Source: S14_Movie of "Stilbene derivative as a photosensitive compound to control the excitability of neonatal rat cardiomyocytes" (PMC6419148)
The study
The authors grow confluent layers of ventricular heart muscle cells from 1-2-day-old Wistar rats and test how c-TAB, a stilbene derivative with trans and cis forms, affects electrical excitation in them.

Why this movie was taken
It belongs to a set (S12-S18) in which the trans form of c-TAB was tested at different concentrations (5-30 µM) and at two temperatures (about 20-23 and 37°C). The file has no label, so the concentration and temperature here are not certain; from the file order it could be about 10 µM. The cells are loaded with the calcium dye Fluo-4 (grey, brighter when calcium rises), viewed at low magnification through a macro-view microscope with an intensified camera. Single panel. The methods give 50 frames per second, but only about half of the file's frames are distinct, so real timing is uncertain. No clock or scale bar. Some layers in the study were paced with an electrode; whether this one was is not stated.

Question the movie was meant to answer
Does excitation travel across the cell layer in this condition, and if so, from where, in what direction, how fast and how regularly?

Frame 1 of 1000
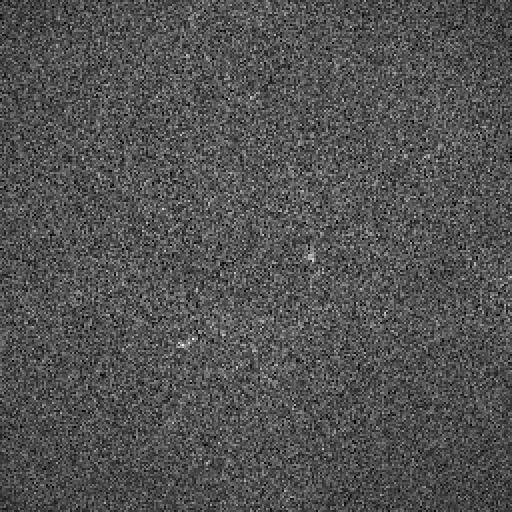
The cells here form a sheet of neonatal rat ventricular myocytes that normally behaves as one excitable tissue. In such layers, an action potential in one cell passes current through gap junctions and brings its neighbours to threshold. Sodium channels drive the fast upstroke, L-type calcium channels then admit calcium, and this triggers further release from the sarcoplasmic reticulum. Fluo-4 reports that calcium rise, so a travelling excitation should appear as a moving bright band, followed by dimming as SERCA and sodium-calcium exchange clear the cytosol. The movie asks whether trans-c-TAB lets this relay continue, slows it, breaks it up or stops it. The related photoswitch trans-azoTAB reduces sodium and calcium currents in neonatal rat cardiomyocytes (PMC4807758), so slowed or failed conduction is plausible.

The layer is probably caught mid-beat. Fluo-4 is low through the middle and upper cells, so these are likely at diastolic calcium, but lower-centre cells beneath and beside the elongated bright spot, and a patch toward the upper right, look slightly raised through heavy camera noise. Two tiny bright spots, one near the centre and one in the lower left-central part of the layer, could be calcium-overloaded or dye-rich cells, or debris; nothing yet marks them as pacemakers. A single frame cannot show whether the raised patches are moving.

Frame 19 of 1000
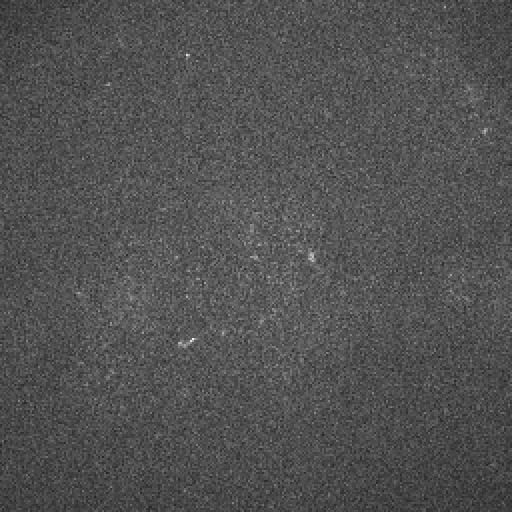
The myocyte layer is conducting: a weak calcium rise is spreading from cell to cell through its lower-central part. Fluo-4 is first raised in cells below and beside the elongated bright spot. The raised zone then widens, and by now cells farther left and up toward the centre are brighter while the starting area has dimmed. New cells lighting as earlier ones recover fits an outward-travelling excitation with calcium clearance behind it, more than a static dye-rich patch. The lower-centre cells were already raised in the first frame, so the true start was missed.

Cells toward the upper-right edge also show a faint raised patch, possibly a second front or the remains of an earlier beat. Both bright spots stay constant, so they are probably overloaded cells or debris, not pacemakers. The low signal could reflect calcium-current block by trans-c-TAB or simply poor dye loading.

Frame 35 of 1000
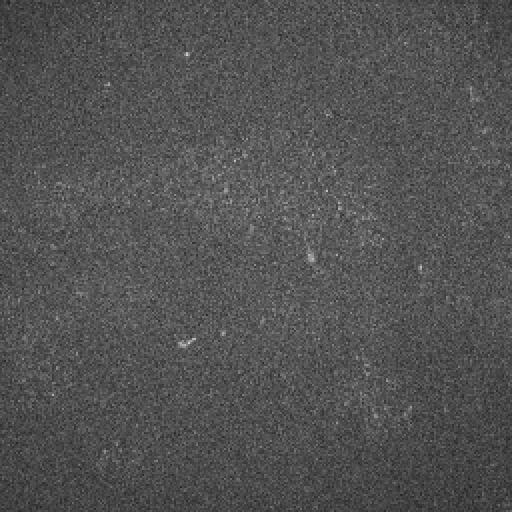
The layer now shows clear propagation: the calcium rise has spread outward on several sides, supporting the earlier reading of a conducted wave. The arc of active myocytes climbs from the centre into the upper-centre and reaches the far left, while its left end bends down into lower-left cells and a separate patch at the lower right brightens. Together these cells form an incomplete ring, open below, around the lower-central area, where Fluo-4 has fallen back. That geometry fits two sources: a focus near the elongated bright spot, spontaneous or paced, or a rotating wave whose free end is curling back at the lower left. One pass cannot separate them.

Excitation probably passes through gap junctions from cell to cell, while the cells behind it clear calcium and are likely still refractory. The upper front gains roughly a sixth of the field in 16 frames; without scale or timing, slowing by trans-c-TAB cannot be judged. Gaps in the ring could mean patchy conduction or weak dye signal. The right-edge patches remain unresolved.

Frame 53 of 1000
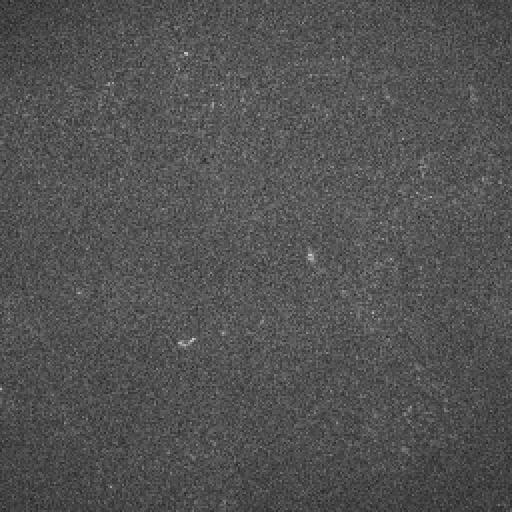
The excitation keeps moving outward, and the cells behind it recover. Myocytes in the upper centre, bright at the start of the interval, return toward resting Fluo-4 as cells nearer the top, especially the upper left, rise in turn. This front advances roughly a sixth of the field in 18 frames, the same pace as before, so it shows no sign of stalling. The lower-right patch peaks, shifts slightly outward and begins to fade.

The two ends of the arc now curl in opposite senses. The left end has passed down through lower-left cells and is moving along the bottom of the layer toward the lower centre, where the wave was first seen; that is a counterclockwise turn. On the right of centre, raised calcium shifts downward past the level of the central bright spot, a clockwise turn. A focal source is therefore less likely, and a rotating, re-entrant wave is a real alternative. Slowed conduction under trans-c-TAB could favour re-entry by giving cells time to recover, but weak coupling could too. The test is whether lower-central cells fire again as a continuation of one of these arms or as a fresh, separate focus.

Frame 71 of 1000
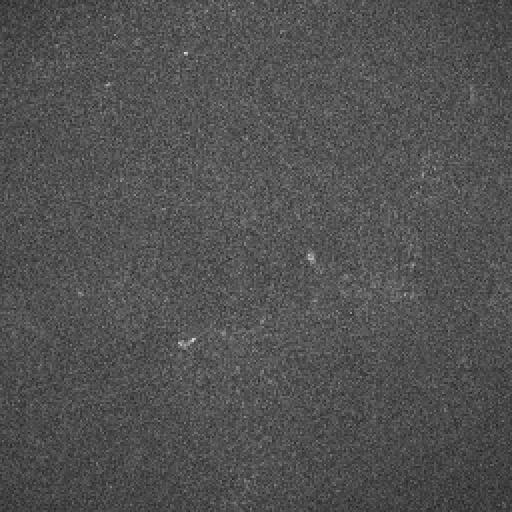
The myocytes around the original starting region are firing again, and the wave reaching them is the left end of the same arc, so the layer is probably sustaining re-entry. Calcium peaked in bottom-left cells near frame 45, then moved along the bottom toward the lower centre, which peaked near frame 63, at about the pace of the main front and with no jump. It then turns up, and by now cells just below and to the right of the elongated bright spot are bright. Up through the centre, down the left and back along the bottom is a counterclockwise circuit. The lower-centre cells were last raised at the first frame, so one turn takes roughly 70 frames, enough for them to clear calcium and for their sodium channels to recover.

The right-hand arm lingers beside and below the central spot, and darker cells separate it from the new activity, so it does not supply the re-excitation. Meanwhile the upper-left cells dim as their wave passes. An electrode or focus at the lower edge could imitate this on one turn, but would have to fire just as the left arm arrives. Trans-c-TAB has not abolished conduction here, though its effect on speed remains unknown.

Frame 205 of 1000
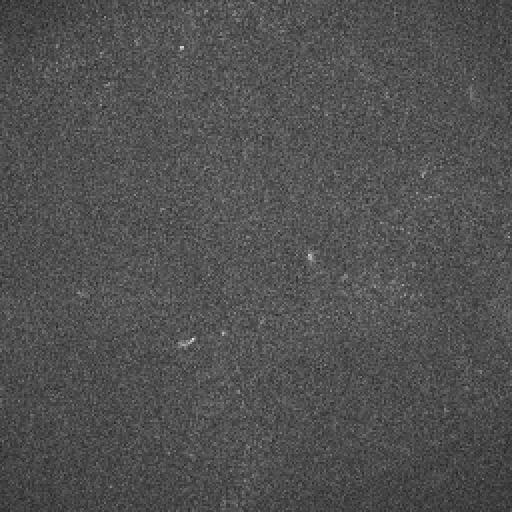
The myocyte layer is still firing rhythmically around the same counterclockwise route. The tissue state nearly matches frame 71, two cycles earlier: Fluo-4 is raised in cells near the lower edge and again to the right of and below the central spot. In the latest cycle, calcium rises from the lower edge through the centre, opens into an arc above it, and reaches the upper left and lower right as central cells recover. The arc's left end again passes down through lower-left cells and along the bottom before the lower centre fires.

The main path repeats every 70 frames, but cells on the right do not follow each turn. Those right of and below the central spot fired near frame 65 and again now, and stayed at rest near 137, when the lower centre fired between. After firing, their activity drifted outward toward the right edge; on the skipped turn, cells at the upper right fired instead, near frame 163.

A constant path and interval with an unbroken return favour stable re-entry in view over an electrode or focus at the lower edge. Sodium and calcium currents evidently recover enough each cycle to sustain conduction there, with no clear progressive block by trans-c-TAB. Slowing cannot be judged without a control.

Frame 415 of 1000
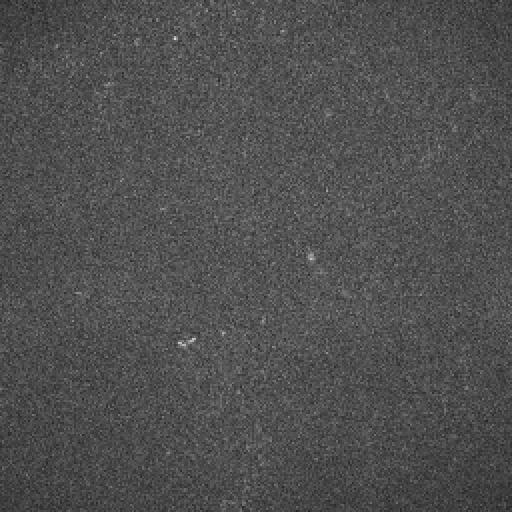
The layer still fires on every turn along its main path, while conduction on the right alternates between beats. In the latest cycle, calcium again rises from the lower edge, spreads past both bright spots, opens into an arc above the centre, and reaches the upper left and lower right before lower-edge cells fire again. The interval stays at 70 frames, so there is no sign of rundown or progressive block.

By contrast, Fluo-4 is not raised in cells right of and below the central spot, although they were bright at this phase at frame 205 and again near 351, two cycles later. They stayed at rest near 275 and again now. Faint activity instead lies farther toward the upper right, where cells also fired near frame 303, on the turn these cells skipped. The right-hand cells therefore conduct every second beat, with neighbouring areas taking opposite beats. Slow recovery of sodium or calcium channels could cause this, and trans-c-TAB might promote it, but weaker coupling or local differences between cells could do the same.

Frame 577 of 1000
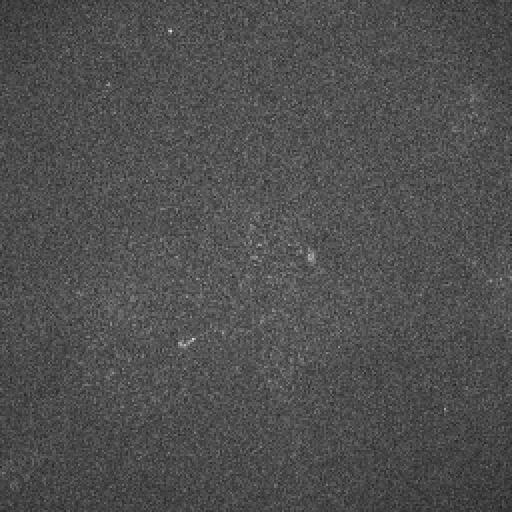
The myocyte layer is still firing at the same rhythm, with no sign of rundown. In the latest cycle, calcium rises at the lower edge, passes the elongated spot and, as now, fills cells from the left of that spot across to the central one. About 70 frames earlier, nearly the same cells were bright. After that beat, the arc moved upward, a separate lower-right patch lit and faded, and the lower-edge cells fired again as the old front reached the top. Successive waves are therefore spaced by roughly one field height, leaving a broad recovered zone between them.

The right side continues its alternation. Cells right of and below the centre fired near frame 490 and were silent when the lower edge fired near 555, just as they were silent at frame 415, two cycles earlier. Faint activity now lies farther toward the upper-right edge, where cells were quiet one beat ago. Because the skipped cells fired again within this interval, lasting weakening cannot explain the gaps. Every-second-beat conduction does, perhaps from slow channel recovery under trans-c-TAB or from poor coupling. The main path shows no block.

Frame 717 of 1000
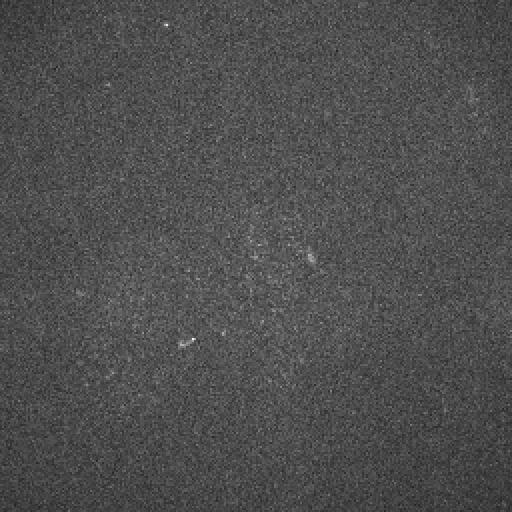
The myocyte layer still conducts every beat on its main path. Two cycles on, Fluo-4 is again raised in cells from left of the elongated spot to the central one, and the 70-frame interval holds, so trans-c-TAB shows no progressive block.

The lower centre is again re-fired by the returning wave. While the arc climbs above the centre, activity appears in cells at the lower left and shifts along the bottom toward the lower centre, which peaks 16-18 frames after the bottom-left cells and then passes excitation up past the elongated spot. This lag has been nearly constant on every turn, as counterclockwise re-entry requires: cells recover before the front comes back. A focus or electrode near the lower edge would need to stay in step with that arrival, so it is less likely.

On the right, cells right of and below the central spot fired near frame 625 and skipped the turn near 695. Cells at the upper right did the opposite, firing near 582, resting on the following turn and active again now. One small upper-right spot stays lit at every phase and is not part of this. Every-second-beat conduction on the right therefore continues.

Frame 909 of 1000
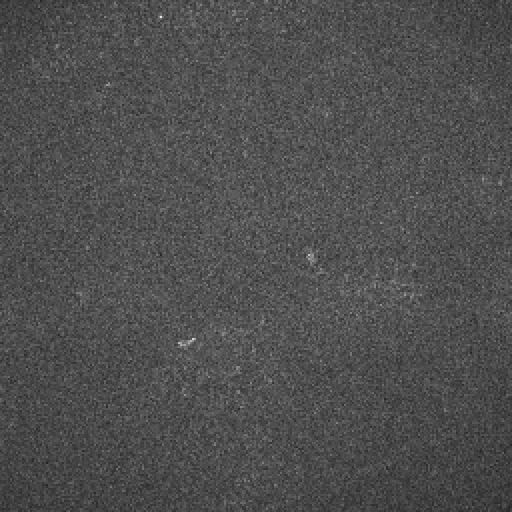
The layer still fires every 70 frames on its main path, while a band of cells on the right follows only every second beat. In this cycle, the right end of the arc curves down into cells right of and below the central spot, which are lit as the lower-centre fires again. One beat earlier they were not raised, and a faint streak lay farther toward the upper right. They also fired near frame 767, two beats ago, so they keep to the same alternate beats as at frames 71 and 205, and frame 415 fell on a skipped one. The lower-right cells, by contrast, have fired every beat.

Slow recovery of sodium or calcium channels could produce this 2:1 response, and trans-c-TAB might promote it, but without a control this is a guess. Weak coupling at the border of the band is another possible cause.

Activity again appears at the lower left, shifts along the bottom and precedes the lower-centre upstroke by the usual lag. This repetition strengthens counterclockwise re-entry over an electrode or focus.

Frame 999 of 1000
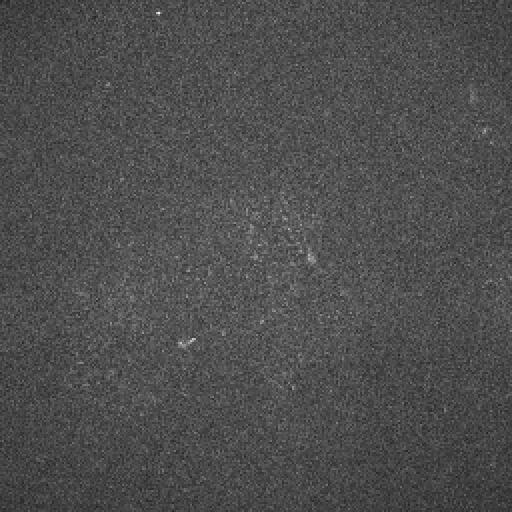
The layer ends as it began, conducting repeatedly along the same route. About 70 frames after the previous beat, the lower-centre cells fire again, and Fluo-4 is now raised in a broad band from left of the elongated spot to the central one. Sodium and calcium currents still recover enough each cycle, so this condition shows no rundown or complete block.

The re-firing again fits counterclockwise re-entry. As the arc climbs and fades at the top, the wave's left end moves down through lower-left cells, faint activity follows along the bottom edge, and the lower-centre fires next. The circuit probably turns within view, below and left of the elongated spot, although a focus below the edge is not excluded.

Cells right of and below the central spot, lit last beat, were not clearly raised when the lower-centre fired this time; a faint streak lay farther toward the upper right. This matches the predicted 2:1 response, possibly from slow channel recovery. Without a control or scale, neither this nor conduction speed can be attributed to trans-c-TAB.

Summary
The neonatal ventricular myocyte layer acted as a rhythmic, electrically coupled sheet driven by a rotating wave. In such layers, sodium current fires each cell, gap junctions pass the excitation on, and calcium entry with store release raises Fluo-4 before pumps and exchange restore it. The first frame already caught raised lower-centre cells. By frames 19-53 the calcium rise had become an arc through the centre toward the top. Its left end then curled down through lower-left cells and along the bottom, and re-fired the lower centre near frame 63.

This circuit repeated about every 70 frames to the end of the movie. Lower-right cells fired on all 14 turns with no dropped beat. A band along the right, from right of and below the central spot to the upper right, fired only every second turn. Excitation neither ran down nor failed on the main path. Because frame timing is uncertain, the period could be about 1.4 s, or 0.7 s if duplicated frames stretch the recording.

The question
This movie answers most of it. Excitation does travel, and its source is in view: activation times run in order through a full cycle around a point just below and slightly left of the elongated spot, which is counterclockwise re-entry. Such spontaneous re-entry is known in neonatal rat monolayers (PMC4452796). From frame 45 to 63 calcium passes from bottom-left to lower-centre cells, and this lag stays at 16-18 frames on every turn, so an electrode or focus at the lower edge is unlikely. The rhythm is very regular, varying by only one or two frames between beats. The front covered about one-sixth of the field in 16-18 frames. Absolute speed cannot be given without scale and time.

The same bright spots mark the same field in neighbouring movies of the set. There the rhythm was faster in S12 and S13 (about 57 and 62 frames), and in S15 fronts were narrow and slow, with irregular beats mostly 100 frames or more apart. A graded slowing by trans-c-TAB would fit, but concentration and temperature are unlabelled, so it is not shown.

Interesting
First, the right-hand band responds 2:1 while the rest follows 1:1. Cells right of and below the central spot fired near frames 65, 207, 351, 490, 625, 767 and 907 and were silent on each beat between; upper-right cells mostly fired on the opposite turns. The pattern is clear. Its cause is not: slow channel recovery or weak coupling would do it. The right side also fires at about half rate in S12 and S13, so the alternation is not special to this condition and may belong to the tissue there. Voltage dye, slower pacing and washout would test it.

Second, a few lower-right cells give much stronger calcium signals than neighbours on the same line, every beat. They could have larger stores, more dye or less cell overlap. The pattern is clear, its cause is not; ratiometric dye, caffeine release and staining for myocytes and fibroblasts would separate these.

Third, lower-right transients keep their relative size (about 9-10%) and half-width (about 22-26 frames) from first beat to last. Only resting fluorescence falls, by about 5%, much like the whole field (about 4%), which fits bleaching. The layer therefore shows no loss of calcium release during this recording. Whether release was already reduced needs an untreated control under the same light.

